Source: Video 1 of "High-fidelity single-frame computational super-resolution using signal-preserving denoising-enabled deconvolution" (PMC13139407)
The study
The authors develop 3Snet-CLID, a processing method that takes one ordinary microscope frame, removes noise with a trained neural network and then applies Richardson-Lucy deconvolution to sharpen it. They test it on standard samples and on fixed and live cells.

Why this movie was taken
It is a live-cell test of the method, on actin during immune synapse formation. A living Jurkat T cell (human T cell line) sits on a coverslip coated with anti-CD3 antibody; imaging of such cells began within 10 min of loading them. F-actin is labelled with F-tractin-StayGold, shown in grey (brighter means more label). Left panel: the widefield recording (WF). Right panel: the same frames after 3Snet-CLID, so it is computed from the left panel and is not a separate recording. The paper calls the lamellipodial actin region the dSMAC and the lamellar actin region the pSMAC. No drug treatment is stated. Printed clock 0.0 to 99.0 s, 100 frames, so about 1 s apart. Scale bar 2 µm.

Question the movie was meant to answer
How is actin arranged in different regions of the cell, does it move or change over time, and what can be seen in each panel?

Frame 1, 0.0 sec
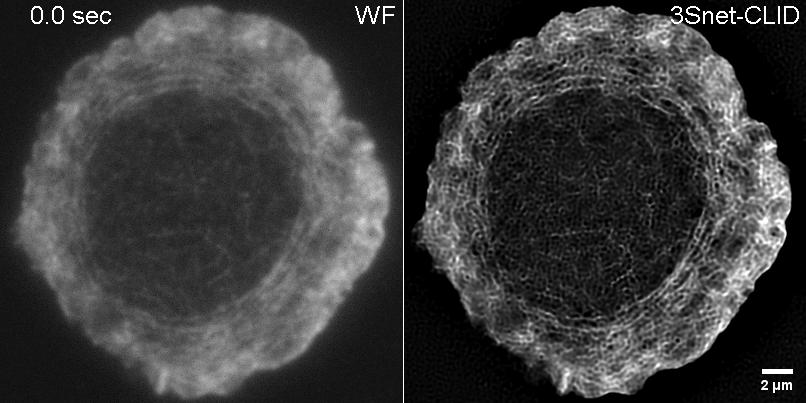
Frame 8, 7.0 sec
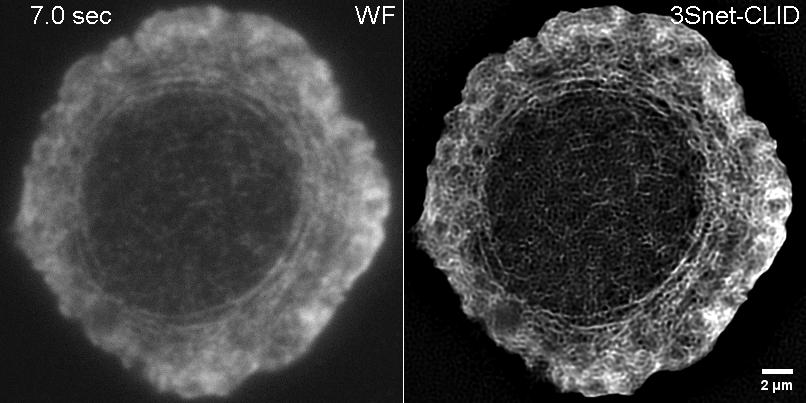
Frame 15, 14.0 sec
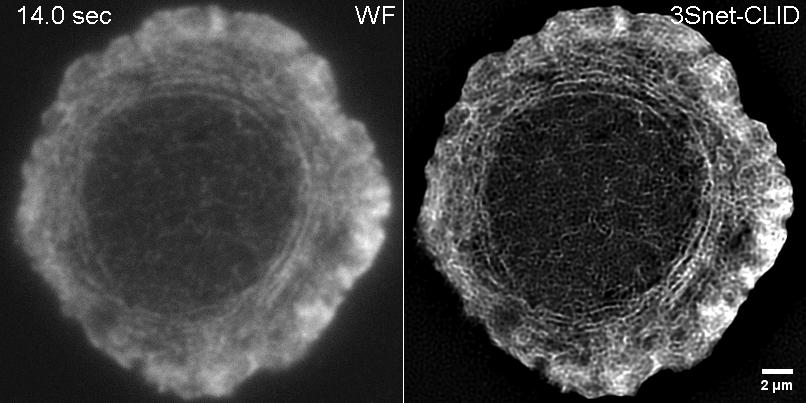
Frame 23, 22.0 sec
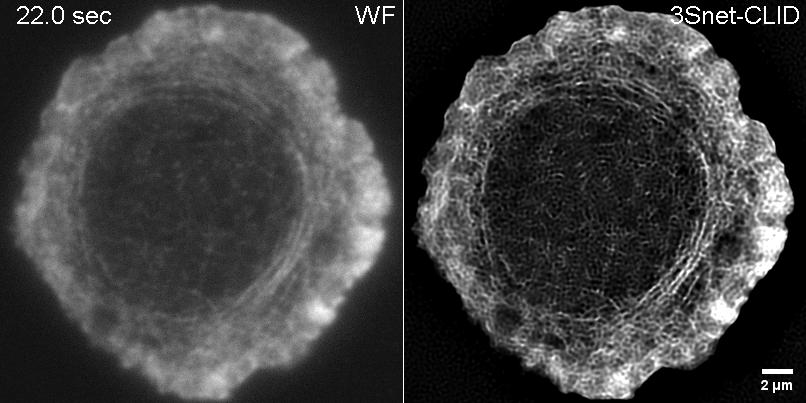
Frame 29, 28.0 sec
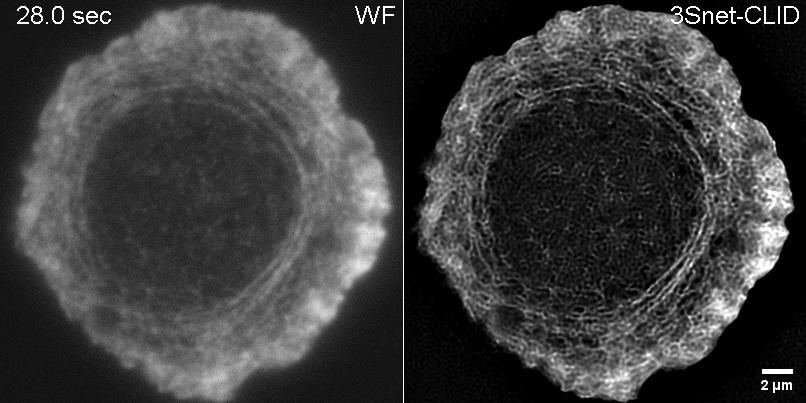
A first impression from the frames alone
A fixed site keeps re-forming an F-actin hole and may shed holes into the inward flow. Seen in frames: a dark patch sits at nearly the same place behind the bright lobes at 0 s, deepens at 14-37 s, and is dark there again around 65-74 s and 82-87 s. It matches to within a few tenths of a µm by eye. In between, a smaller dark core lies farther inward (about 42-46 s) and then fills by 54 s. Another core moves inward by about 0.4 µm between 77 and 82 s. The surrounding network flows at about 25-75 nm/s, so a passive gap should have been carried several µm during the movie. Inference: the site makes holes repeatedly, and some are carried off and filled. A local sink for filaments, an adhesion or membrane lift-off zone, or an organelle or vesicle under the membrane could mark it. The notes describe persistence, but not this recurrence or possible shedding.

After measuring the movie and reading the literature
A lasting thin spot in flowing T-cell actin
In one spreading T cell, a patch about 1 µm wide keeps less actin signal than its surroundings for almost the whole 100-second movie although the actin network flows inward through it, and small darker cores in it drift inward less than 1 µm and fade; why the patch stays there is not known.

At the edge of a Jurkat synapse actin is built at the rim, streams inward through the dSMAC and gathers into pSMAC arcs. The first reader saw a dark patch on the lower right flank that seemed to stay put, re-form and shed holes.

First, what could not be shown. There is no membrane, adhesion or TIRF channel, so a cause cannot be tested. The patch stands out at its own depth in the ring (shuffle p=0.0025 for 10 and 20 s blocks, 0.022 for 33 s) but not when all depths are searched (p=0.12-1.0). It is one patch in one cell.

What is seen: the patch is in raw widefield. It averages 0.78 of same-depth neighbours and is below 0.9 in 95% of frames. Meanwhile the network flows through it at about 50 nm/s, from about 75 outside to about 30 in the arcs. A passive gap would have gone about 5 µm.

'Re-forming' is not supported: the deficit deepens twice (about 16-30 and 78-90 s) and never closes. 'Shedding' is weakly supported: 8 dark cores were tracked, 3 starting within 4 px of one outer point; they moved 0-0.92 µm at a median of 20 nm/s, slower than the network. The 77-82 s shift measures 0.30 µm. Birth counts are high (96th-98th percentile) but not unique, and a second site is darker.

My explanation, inferred: actin signal is lost at the base of the lamellipodium, somewhat more here than at one control azimuth. Intensity falls from 185 to 67 as flow slows. Upstream brightness leads the site by 6 s at 1 µm and 13 s at 2 µm, but 30 of 73 azimuths show ordered lags and 6 of 73 are as strong, so this is general transport. These lags are also shorter than the flow predicts. The main rival is an organelle or raised membrane.

In Movie 2, 3 of 5 boundary spots beat the same null at 10-20 s blocks and 1 at 33 s. Flow there is slow, and both channels covary across the ring (r=0.79), so it does not decide.

The paper's Fig. 4a kymograph crosses this flank and shows the dark band; text, movie descriptions and Supplementary Fig. 5 do not discuss a fixed low-actin site in what I read. The nearest opened paper describes adhesion-set borders between fast and slow flow; stochastic synaptic clearings and topography artefacts are also known. The likeliest Jurkat precedents could not be opened. This is a measured example of a familiar border zone, of modest interest.

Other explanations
1) Organelle or vesicle under the membrane, membrane lift-off or thinning dims the signal without filament loss: 33%. For: site B is round and sharp; in Movie 2 spot (396,263) is dim in F-actin (-0.46) and EB1 (-0.38). Against: only that 1 of 5 spots is clearly dimmer in EB1 than the ring-wide relation (r=0.79, slope 0.67) predicts; the other 4 lie near or above it; bleed-through and thickness are not separable. B's own flow readings conflict (3-10 nm/s by kymograph; 28 nm/s by PIV). In patch A texture keeps flowing. Not testable without a membrane channel.

2) A specific fixed site (adhesion, cofilin, glass-bound receptor cluster) that repeatedly makes holes: 8%. For: 3 of 8 cores start within 4 px of one point; births at the 96th-98th percentile. Against: not unique, no marker, no closing between episodes.

3) Chance persistence of ordinary low-density network among many possible sites: 10%. For: all-depth shuffle p=0.12-1.0. Against: p=0.0025-0.022 at its own depth and below 0.9 in 95% of frames.

4) Optical or computed artefact: 4%. It is in raw WF, its depth varies (0.66-0.90), so not fixed shading, and azimuthal normalisation at equal depth does not use the bright lobe. The lobe does inflate DoG contrast.

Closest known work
Nearest opened: PMC2535565 (passages). In spreading fibroblasts nascent adhesions slow flow locally and set the border between fast lamellipodial and slow lamellar flow; it cites work that most lamellipodial filaments disassemble locally. Same: a place where flow slows and actin thins. Differs: not a T cell; the passages read describe a border, not a lasting micron-sized patch. What is left as new: one lasting patch with network flow through it, in one Jurkat cell.

PMC5835143 (passages): NK and cytolytic T cells; clearings form and vanish stochastically, independent of lytic granules; contact topography can mimic actin-depleted areas. Differs: granule-sized, no persistent retrograde flow in the NK cells.

PMC6898998 (passages): Jurkat actin is dominated by the lamellipodium; no fixed patch in the passages found.

PMC12936205 (passages): outward actin waves in primary T cells, stated missing in Jurkat; the drift here is inward.

PMC2652108 and PMC4448150: abstract openings only; filament loss toward the lamellipodium rear, and synapse-wide actin reduction in CTL.

Could not be opened: the Murugesan 2016 Jurkat arc paper (PMC5100289) and PMC3279382 (tried as Yi 2012, id from memory). These are the likeliest precedents, so absence in print is not claimed.

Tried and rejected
Rejected: fixed shading (depth varies 0.66-0.90); complete closing and re-opening (deficit never vanishes); far-travelling shed holes (displacement at most 0.92 µm). Withdrawn from my first draft: that the upstream-to-site lag order is special to the patch (30 of 73 azimuths are ordered, 6 of 73 as strong); and the shuffle p of 0.0017 as a whole-ring result (a check left out site B and searched only the patch's depth; a check gives 0.12-1.0 over all depths). Not claimable: periodicity (2 episodes). Inconclusive: EB1 channel as an organelle test; Movie 2 fixed-place null, 3 of 5 spots at 10-20 s, 1 of 5 at 33 s. Not trusted: Movie 2 PIV of 0 nm/s at 4 of 4 sites while kymographs show slow drift; PIV r values above 1 in a check (normalisation slip; a check corrects this for the patch only).

